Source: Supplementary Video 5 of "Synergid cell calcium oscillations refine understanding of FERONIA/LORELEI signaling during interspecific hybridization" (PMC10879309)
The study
The authors film living, dissected Arabidopsis thaliana pistils to follow calcium in the synergid cells, the two cells flanking the egg that receive the pollen tube, and compare pollen of the same species, other species or a mutant on wild-type and mutant females.

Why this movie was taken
It is the cross of an A. thaliana lorelei (lre) mutant female with wild-type Arabidopsis lyrata pollen; LORELEI is the co-receptor of the synergid receptor kinase FERONIA. The synergid cells express the FRET calcium sensor Yellow Cameleon 3.6 (pMYB98:YC3.60; YFP/CFP ratio rises with calcium). The A. lyrata pollen has no fluorescent marker. Single-panel confocal composite; the speckled outlined area is probably the region where the ratio was calculated, but the paper does not explain the display colours. The tilted frame with black corners probably comes from drift correction. Images were taken every 10 s, from before pollen tube contact until 1 h after; no clock or scale bar is visible in the frames supplied.

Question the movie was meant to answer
How does the calcium signal in lorelei mutant synergid cells behave over time when a pollen tube of another species is received?

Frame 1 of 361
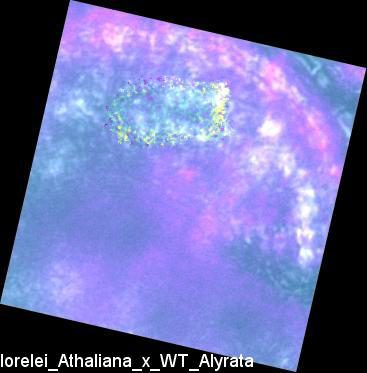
The two synergid cells sit beside the egg at the micropylar end of the ovule, and their job is to attract a pollen tube and make it stop and burst so that the sperm are released. In same-species crosses, the arriving tube triggers calcium oscillations that begin at the micropylar pole of the synergid and peak as the tube ruptures (PMC6358865). The receptor kinase FERONIA concentrates at the filiform apparatus there, and in *lre* ovules much of it stays inside the synergid instead (PMC4458842). *A. lyrata* tubes are attracted to *A. thaliana* embryo sacs but often keep growing inside, as tubes also do in *lre* mutants (PMC4792959). This cross combines both handicaps, asking whether any calcium response remains.

At the start, the synergids appear intact: the YC3.60 signal fills one compact, elongated domain, probably both cells overlapping, with no sign of collapse or leakage. The ratio looks fairly even inside, but one class of signal is denser at the blunt end, which faces the way labelled tubes enter in similarly oriented ovules of this series and is therefore probably micropylar. In the wild-type same-species movie, the same display class fills the synergids as the tube bursts, so it very probably marks high calcium. One frame cannot tell a local rise at the filiform apparatus from dim, noisy sensor at the edge. No unlabelled tube can be identified, so contact is unknown.

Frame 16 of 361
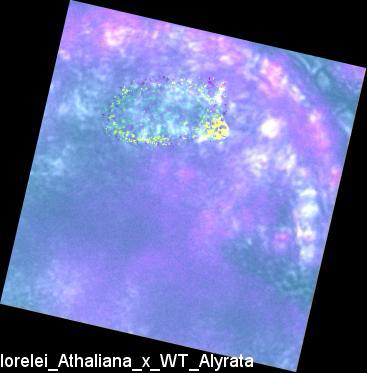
The synergids stay intact over these two and a half minutes, and the body of the pair shows no sustained, cell-wide calcium change, but their presumed micropylar end pulses. High-ratio signal fills that end by about 20 s, is nearly gone by 60 s, returns at about 80 s mainly on one side, almost vanishes again at about 110 s, and is back by 130 s, ending as a compact cluster in one corner.

The repeated appearance and loss within tens of seconds weakens noise as the sole reading, because neighbouring ovule tissue stays still and random noise should not gather into a solid patch. Brief calcium rises at the filiform apparatus fit better. In the wild-type same-species movie of this series, the tube-facing end of the synergids gives similar rises, each lasting about 10 s, so an *A. lyrata* tube may already be close or touching. Dim sensor at the edge could exaggerate the rises. No tube can be recognised, so contact cannot be claimed, and the spacing is not yet a rhythm.

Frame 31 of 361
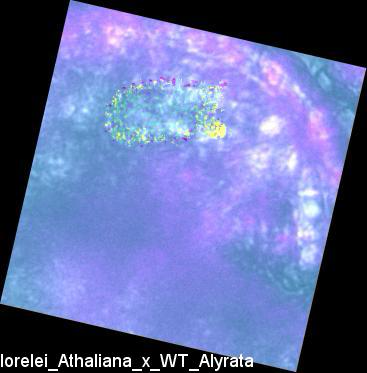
The synergids remain intact, and their presumed micropylar end keeps pulsing while the cell bodies stay even. The corner cluster disappears within 10 s of the last view, stays weak for about 30 s, then returns as a solid patch for roughly a minute; it weakens again around 110-130 s and is strong once more at the end.

Such complete loss and return in the same corner argues against a constant local bias, such as autofluorescence from neighbouring tissue, and favours repeated calcium rises near the filiform apparatus, perhaps in one of the two cells. In same-species crosses, contact-triggered signals begin at the micropylar pole and spread toward the chalazal pole (PMC6358865). No spread is seen here, but this does not exclude tube contact: several pulses in the wild-type same-species movie also stay at the tube-facing end. The intervals are uneven, so this is not a regular oscillation. No tube is recognisable, and no effect of losing LORELEI can be inferred.

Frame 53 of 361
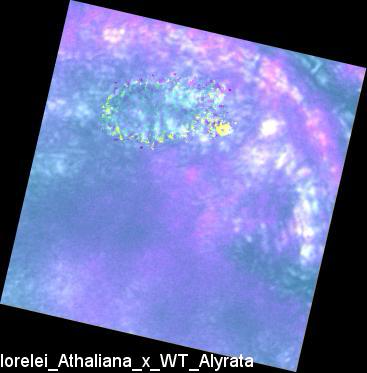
The synergids still show no cell-wide calcium response: over about 3 min 40 s the YC3.60 domain stays continuous, with no sustained ratio rise through its interior and no sign of collapse. The high-ratio patch at the presumed micropylar end fades within about 40 s, flashes back at 60 s for about 10 s, then stays away for nearly two minutes. In the last 40 s it returns in the same corner, vanishes for one 10 s step and reappears.

The longer pause shows that these rises do not keep a regular beat. Their return to the same corner supports recurrent, confined calcium rises near the filiform apparatus. In the final steps the surrounding tissue also changes slightly more than usual, so a small focal shift may modulate the last flashes. No tube is recognisable and nothing spreads into the cell bodies; whether a tube has touched is unknown, and the quiet interior cannot yet be attributed to losing LORELEI.

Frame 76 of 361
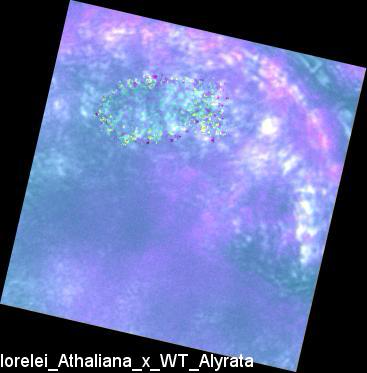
The synergids remain intact, and the presumed micropylar end gives its strongest calcium-like rise so far while the cell bodies stay even. High-ratio signal spans that end at about 20 s and fades by 40 s. At about 70 s it fills the whole end, becomes densest in the corner opposite the earlier one, holds for about 30 s and has scattered by 120 s. The same opposite corner lights up again at about 160 s and, more weakly, at 200 s before the end turns mixed.

This side switch corrects my emphasis on one fixed corner. Brief, separate rises in the two synergids near their filiform apparatus would explain it, although the cells cannot be resolved. Neighbouring tissue does not move during the main rise, which argues against a focal shift, while the mixed high and low values between rises suggest dim sensor there. The rises do not spread into the rounded part and are irregularly spaced, so they are not an organised oscillation. No tube is recognisable, and no effect of losing LORELEI can be inferred.

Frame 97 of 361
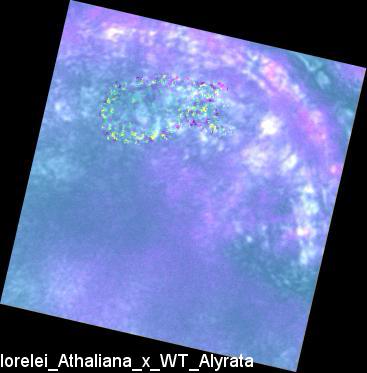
The synergids show no cell-wide calcium response or collapse, and the pulsing at their presumed micropylar end weakens. Over these three and a half minutes high and low ratios stay mixed there; the clearest event is a small high-ratio cluster at about 100 s, beside the flank that is becoming indented, which is gone 20 s later. Nothing spreads through the cell bodies.

The YC3.60 domain is now narrower toward that end, with one flank indented, while the opposite end is rounder. Weaker sensor in the narrowed part would make its ratio noisier and could hide small calcium rises, so the decline in flares need not mean that the cells have fallen silent. An arriving tube pressing on the synergids could also deform this end, but none is recognisable. Neither contact nor an effect of losing LORELEI can be claimed yet.

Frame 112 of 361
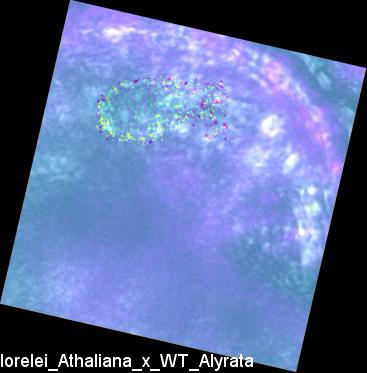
The synergids remain intact, but their presumed micropylar end gives a strong, brief calcium-like rise while the cell bodies stay quiet. At about 50 s, within one 10 s step, a nearly solid high-ratio patch fills that end, strongest at the corner beside the indented flank. It has broken up 10 s later and leaves only a small remnant in that corner at 70 s. A weaker, mixed cluster then sits further inward, along the neck and its indented flank, between about 80 and 140 s. This is not convincing spread, because no continuous front travels into the rounded end.

The patch is coherent and the surrounding tissue does not change with it, so focus or noise explains it poorly. A short calcium rise near the filiform apparatus is the better reading, resembling the 10 s rises at the tube-facing end in the wild-type same-species movie, although a momentary drop in the CFP channel where YC3.60 is dim would look similar. The indentation persists, but no tube is recognisable, so neither contact nor an effect of losing LORELEI is shown.

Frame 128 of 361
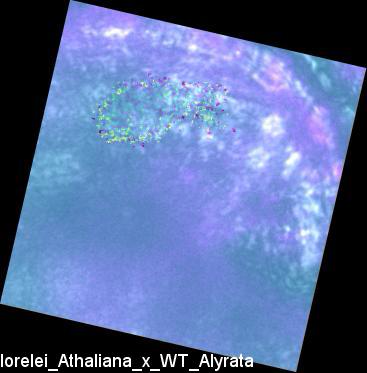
The synergids remain intact and mostly quiet, with one short exception. For two and a half minutes the presumed micropylar end carries only mixed high and low ratios, and no front moves into the rounded cell bodies. Then, 10 s before the end of the interval, a small solid high-ratio spot lights up at the outermost corner, beyond the indented flank, and is gone in the next step.

A mixture of high and low ratios also flickers along the rim of the rounded end, away from the filiform apparatus, so dim sensor at the domain's edges explains the background flicker. The compact spot is different: it appears without a change in neighbouring tissue and could be another brief, local calcium rise, though sensor is faint in that corner.

The indented flank has now lasted over five minutes, so a passing focus flicker is unlikely. It could be the pair's natural taper, a lasting focal shift or pressure from a neighbour. With no recognisable tube, contact remains unproven and the quiet cannot be assigned to losing LORELEI.

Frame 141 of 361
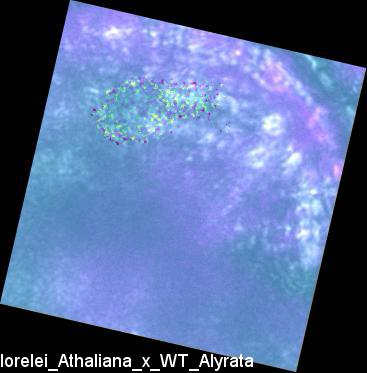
The synergids remain intact, but the ratio pattern, so far most variable at the presumed micropylar end, now reaches into the cell bodies. About 20 s in, that end carries a cluster of low-ratio signal, unlike the earlier high-ratio flares, and low values return there late in the interval. From about 70 s high-ratio signal gathers instead in the neck and along the indented-side flank of the rounded part, and by 2 min 10 s it is scattered through the neck and much of the rounded part, where the interior had been fairly even.

This could be the start of a wider calcium rise, but no steady front advances: the high-ratio signal moves between neck and rounded flank, and stays scattered rather than solid. Weaker YC3.60 signal would also scatter extreme ratios inward, and the shortened narrow tip fits that or a focal shift. No tube is recognisable, so contact remains unproven.

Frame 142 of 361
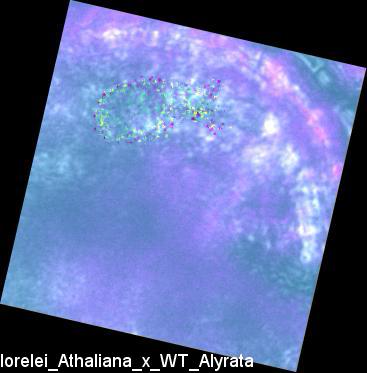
The synergids' interior is quiet again after a single 10 s step, so the wider ratio change I raised as a possibility in the last note was not sustained. The scattered extreme pixels have cleared from much of the rounded part, leaving mainly its rim, while the neck stays mixed. A calcium rise could end this fast, but the surrounding ovule tissue changes in the same step: its bright bodies alter shape and the band along the ovule's edge becomes sharper. A change of optical plane, from refocusing or a small ovule movement, therefore explains the switch better than calcium recovery.

In this new view, the presumed micropylar end of the YC3.60 domain looks forked, with a cluster at each corner. These might be the tips of the two synergids, or just dim sensor at the edges. The pair has not collapsed. An arriving tube could nudge the ovule, but none is recognisable, so contact remains unproven.

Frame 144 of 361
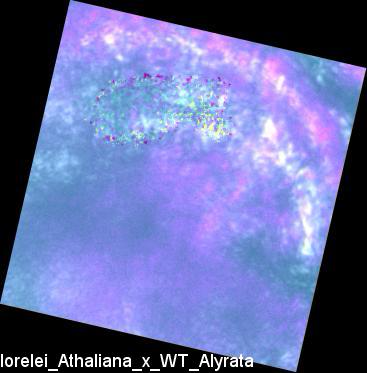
The synergids remain intact, and the pair shows no cell-wide calcium change over these 20 s. What shifts is mainly how much of the presumed micropylar end can be measured. The forked tip fills in within 10 s and becomes a broad, blunt end reaching slightly closer to the ovule's edge, so I was probably wrong to suggest that the prongs were two synergid tips; the gap was more likely dim sensor.

The high-ratio signal, which had scattered through the cell bodies before the last switch, now gathers along the indented flank of the neck and thickens at the adjacent corner. A local calcium rise there is possible, but the corner overlaps a bright body that continues outside the YC3.60 domain, and the ovule's edge band blurs at the same time. The tissue is therefore probably still moving through the optical plane. Movement could come from a tube pushing in, but none is recognisable, so contact remains unproven.

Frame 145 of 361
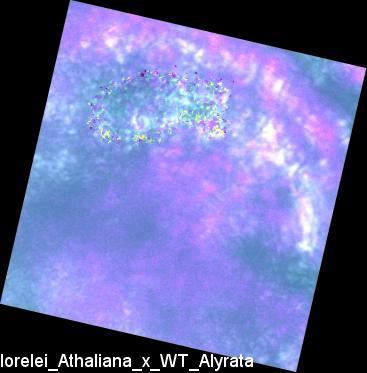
The synergids remain intact, and the gathering at the corner beside the indented flank has not developed into a calcium response. Within 10 s that cluster thins and becomes mixed, while pixels of the same class appear at the opposite corner and along the flank of the rounded end, far from the presumed filiform apparatus. No front crosses the interior between these places, so a spreading calcium wave is unlikely. Dim YC3.60 at the edges explains the pattern better.

The rounded end reaches slightly further from the presumed micropylar end, and a small curled feature sharpens inside it as the surrounding tissue changes texture. This supports continued movement through the optical plane rather than cell swelling. The curl could be cytoplasm around a vacuole or nucleus, but one frame cannot identify it. No tube is recognisable, so contact remains unproven.

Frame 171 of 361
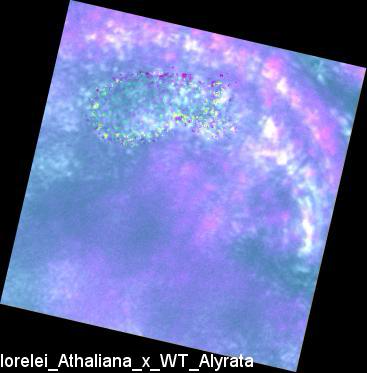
The synergids stay intact and quiet: over about 4 min 20 s the YC3.60 domain keeps its two-part shape, and its interior shows neither a sustained, cell-wide ratio change nor collapse. The neck remains mixed and the presumed micropylar end produces no solid flare; by the end its tip is only sparsely marked.

Along the rounded part, high ratios tend to sit on the indented-side flank and low ratios on the opposite one, and they recur there through most of the interval. Opposed calcium changes in two cells could do this, but a slight offset between the CFP and YFP images would give the same paired rims, so I would not read them as signalling.

The curl in the rounded part persists for almost three minutes, then blurs, so it is probably a real structure, such as cytoplasm around a nucleus or vacuole, leaving the optical plane as nearby tissue also shifts. This lull follows frequent flares in the first twelve minutes and sparser ones after, so it could be a pause after a tube's arrival as well as a wait for one; no tube is recognisable.

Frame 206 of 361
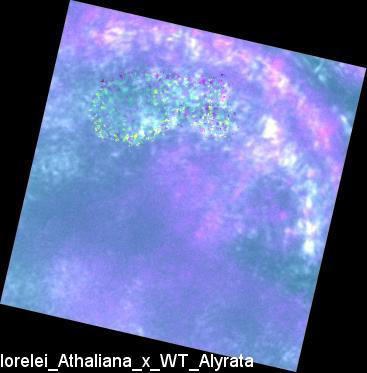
The synergids remain intact, and the pair still mounts no sustained, cell-wide calcium response, now about 34 minutes into the recording. Local activity resumes after the lull. About two minutes into this interval, high-ratio signal gathers briefly in the neck. At about 2 min 50 s it marks the indented-side flank of the rounded part, and at about 3 min 20 s a stronger patch forms along the neck's indented flank toward the presumed micropylar end, fading over the next 30 s.

The patches lie partly within the YC3.60 domain, so an offset between the CFP and YFP images, which still fits the opposed flanks, explains them less well, and neighbouring tissue does not move during them. Brief calcium rises near the filiform apparatus are plausible. Their shift between neck and rounded flank goes back and forth, so it is not a wave travelling one way.

No front reaches the rounded cell bodies. No tube is recognisable; the cells may be responding weakly to one, but an arrival has not been seen.

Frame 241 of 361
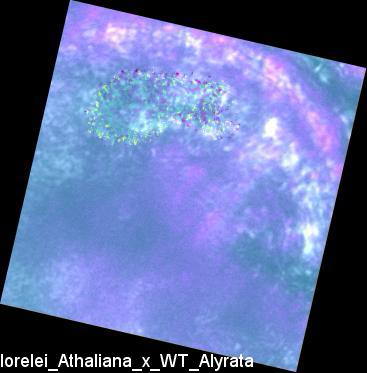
The synergids remain intact at about 40 minutes, and activity now moves to the rounded end, away from the presumed micropylar pole. About 3 min 40 s into this interval, high-ratio signal rises over 10-20 s into an almost solid crescent along the rounded end and its indented-side flank, the largest ratio change so far. It breaks up within 10 s, rebounds partly in the next step and is scattered again about 40 s after its peak. At about 5 min 30 s a small high-ratio cluster lights up at the presumed micropylar tip for a single step.

The crescent appears while neighbouring tissue stays still, so tissue movement explains it poorly, and a brief calcium rise in peripheral cytoplasm is plausible. Low ratios remain on the opposite flank, as an offset between the CFP and YFP images would give, so the rim may exaggerate the size of the rise. No front links the neck to the rounded end. The domain does not collapse and no tube is recognisable.

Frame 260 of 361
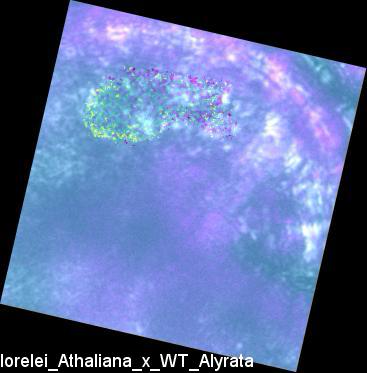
The synergids remain intact, but the pair now produces its strongest ratio rise so far, again at the rounded end, away from the presumed micropylar pole. The rim there thickens slightly about a minute in. Within another 40-50 s high-ratio signal forms an almost solid crescent around that end and its indented-side flank, which breaks up over the next 30 s and is back to scattered signal about 60 s after its peak.

During the rise high ratios also increase in the neck, peaking near the micropylar tip about 10 s after the crescent does, which a simple CFP/YFP offset does not predict. Neighbouring tissue does not move. A calcium transient in peripheral cytoplasm, perhaps around a vacuole, is therefore plausible, larger and longer than the one four minutes earlier. YC3.60 is dim at the rim, however, and low ratios stay on the opposite flank, so its size is uncertain.

No front from the neck is resolved, unlike the micropyle-first spread in same-species crosses (PMC6358865). Two crescents do not establish oscillation, and with no recognisable tube, contact remains unproven.

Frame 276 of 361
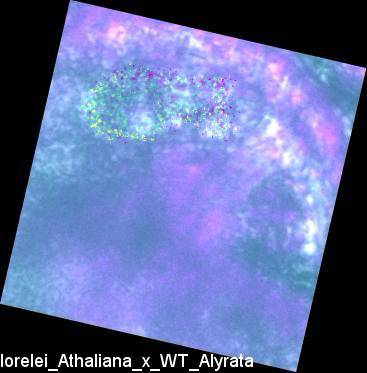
The synergids remain intact about 46 minutes in, and now both ends of the pair flare. The rounded end's rim thickens within 30 s. At about 40 s, in a single 10 s step, high-ratio signal fills the presumed micropylar end, the strongest rise there in the recording so far, while the rounded rim is still raised; by the next step the micropylar end is back to mixed signal. The rounded rim brightens again on its indented-side flank at about 140 s and is sparser 10-20 s later.

The micropylar patch is coherent and the neighbouring tissue does not move with it, so a brief calcium rise near the filiform apparatus is plausible. It comes about two minutes after the crescent at the other end, and no front is seen crossing the neck between them, so either a fast signal missed between frames or separate local rises could be at work.

The rounded rises are about 110 s apart here and low ratios stay on the opposite flank, so a slow rhythm is conceivable but not shown. No collapse or recognisable tube marks reception, and these changes cannot be tied to *A. lyrata* pollen or to losing LORELEI.

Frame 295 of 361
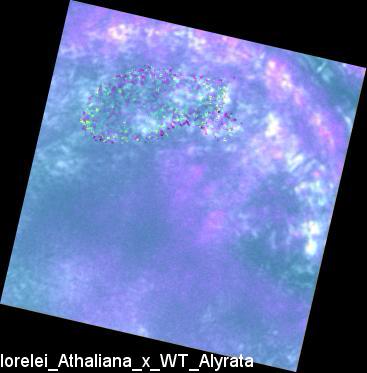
The synergids remain intact at about 49 minutes, and the pair gives one more peripheral rise before its rounded end goes quieter. High-ratio signal builds from about 30 s, peaks at about 40 s as a dense crescent on the rounded end and its indented-side flank, roughly half the extent of the largest one, and drops sharply in the next 10 s step. It is weak by 60-70 s and mostly scattered by 130 s. The presumed micropylar end takes no part in it.

This rise came only about 60 s after the last one, and none follows at a comparable spacing, so a regular oscillation is unlikely. Neighbouring tissue barely changes at the peak, so a brief calcium rise in peripheral cytoplasm remains plausible. By the end low ratios line both flanks and the tip, and high ratios have become rare. That could mean that calcium is settling to a lower level, or that the sensor is bleaching. No front, collapse or recognisable tube indicates reception.

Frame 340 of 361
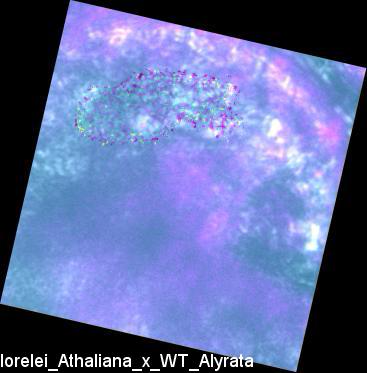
The synergids remain intact at about 56 minutes, and the flaring has stopped. Over seven and a half minutes neither end produces a solid high-ratio patch; a faint, scattered rise in the neck at about two minutes is the most that appears. Instead low-ratio signal becomes denser through much of the domain, most of all at the presumed micropylar end, where it marks both corners and the inner neck by about 6 min 20 s.

This slow drift is not a local calcium rise. Resting calcium may be falling, but unequal bleaching of CFP and YFP is at least as likely, because same-species crosses in this series, with wild-type or *lre* females, also drift toward low ratio over the hour. Bleaching would make further small rises harder to see.

The rounded end also reaches further from the presumed micropylar end, so the pair looks longer than before. The series is described as running to 1 h after contact, and this recording lasts about an hour, so contact probably came early. The flares of the first three quarters of an hour would then be the pair's response to *A. lyrata*, but this cross alone cannot separate foreign pollen from LORELEI loss.

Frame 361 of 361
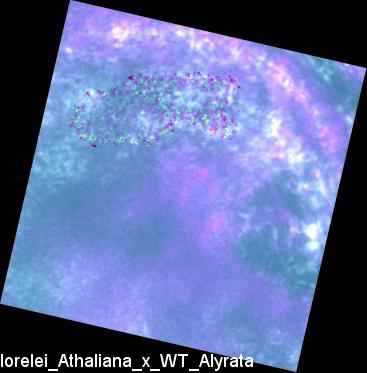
The synergids end the recording at about one hour still apparently intact and without a sustained, cell-wide calcium response. No high-ratio flare occurs in these last three and a half minutes. Low-ratio signal stays scattered along the presumed micropylar end, densest in the corner beyond the indented flank, and along much of the rim, so the earlier crescents and micropylar flares were not followed by a further response.

The YC3.60 domain keeps its two-part shape and has lengthened by about a third since the start, with no sign of the synergid degeneration that normally accompanies tube burst. In the wild-type same-species movie of this series, by contrast, the labelled tube bursts after about 47 minutes, the ratio surges through the cells and the sensor domain shrinks abruptly. If contact came early here, the lack of either event fits a tube that was not properly received, but neither its arrival nor overgrowth is visible.

Weak, local signals could still be hidden in dim, bleached sensor. Losing LORELEI may limit the response, but separating this from foreign pollen requires replicate wild-type female × *A. lyrata* and *lre* × *A. thaliana* crosses.

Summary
Synergids attract a pollen tube, sense it at the filiform apparatus and make it burst. In same-species crosses their calcium oscillates from the micropylar pole and peaks at tube rupture (PMC6358865). Here, *lre* synergids facing *A. lyrata* pollen stayed apparently intact for an hour and gave no sustained, cell-wide YC3.60 rise, but they were not silent.

Brief, local high-ratio flares, most lasting 10-30 s, recurred at the presumed micropylar end from the first 20 s until about 12 min, about 20-130 s apart. Strong or compact flares followed there at about 17 and 21 min. After a lull, patches appeared in the neck at 30-32 min. Crescents then formed around the opposite, rounded end at about 38, 42, 45.5 and 46.5 min, the largest at 42 min, and the strongest micropylar flare of the hour came between them, at about 44 min. No solid flare followed; low ratios spread until the end. No travelling front was resolved.

An indented flank appeared by 16 min and persisted, and across the hour the domain lengthened. No collapse or identifiable tube was seen.

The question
The *lre* synergids showed irregular, confined calcium-like rises for about 47 minutes, then none, with no cell-wide surge and no visible degeneration. The best candidates are frames 3, 60, 102, 228, 252, 264 and 280, when neighbouring tissue hardly moved; frames 1, 144 and 361 show the domain persisting. High ratio is identified by comparison: in the wild-type same-species movie, the same display class lights up for about 10 s at the tube-facing end and fills the cells when the tube bursts at about 47 min. Losing LORELEI therefore did not visibly abolish brief local rises, but the surge that accompanies reception is missing. Contact probably came early, judging from the recording window and the immediate flares, but neither contact nor overgrowth is visible. Dim sensor and small offsets between CFP and YFP may exaggerate rises at the rim, and one cross cannot separate LORELEI loss from foreign pollen.

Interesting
1. The YC3.60 domain lengthens by roughly a third between frames 1 and 361, mainly away from the presumed micropylar end, while the tissue beside the rounded end hardly moves. Part comes as a step at the optical-plane change near 24 min, but most is gradual. The synergids might be stretched or displaced, perhaps by an overgrowing tube, but a focal change or shifting ratio mask could contribute. I am confident of the lengthening and unsure of its cause. Z-stacks with a membrane marker and labelled pollen would test it.

2. The high-ratio class largely gives way to the low-ratio class by frame 361. Same-species crosses in this series, with wild-type or *lre* females, drift the same way, so unequal CFP and YFP bleaching is the likelier cause, though falling resting calcium is not excluded. Unpollinated ovules and a calcium-insensitive FRET control would separate them.

3. Activity moves from the micropylar end to the rounded end after about 38 min, and the flare at 44 min lights the micropylar end while the rounded rim is only moderately raised. Calcium release in peripheral cytoplasm, independent of LORELEI, is possible but uncertain. Faster volumetric imaging with a brighter sensor, in pollinated and unpollinated *lre* ovules, would test it.

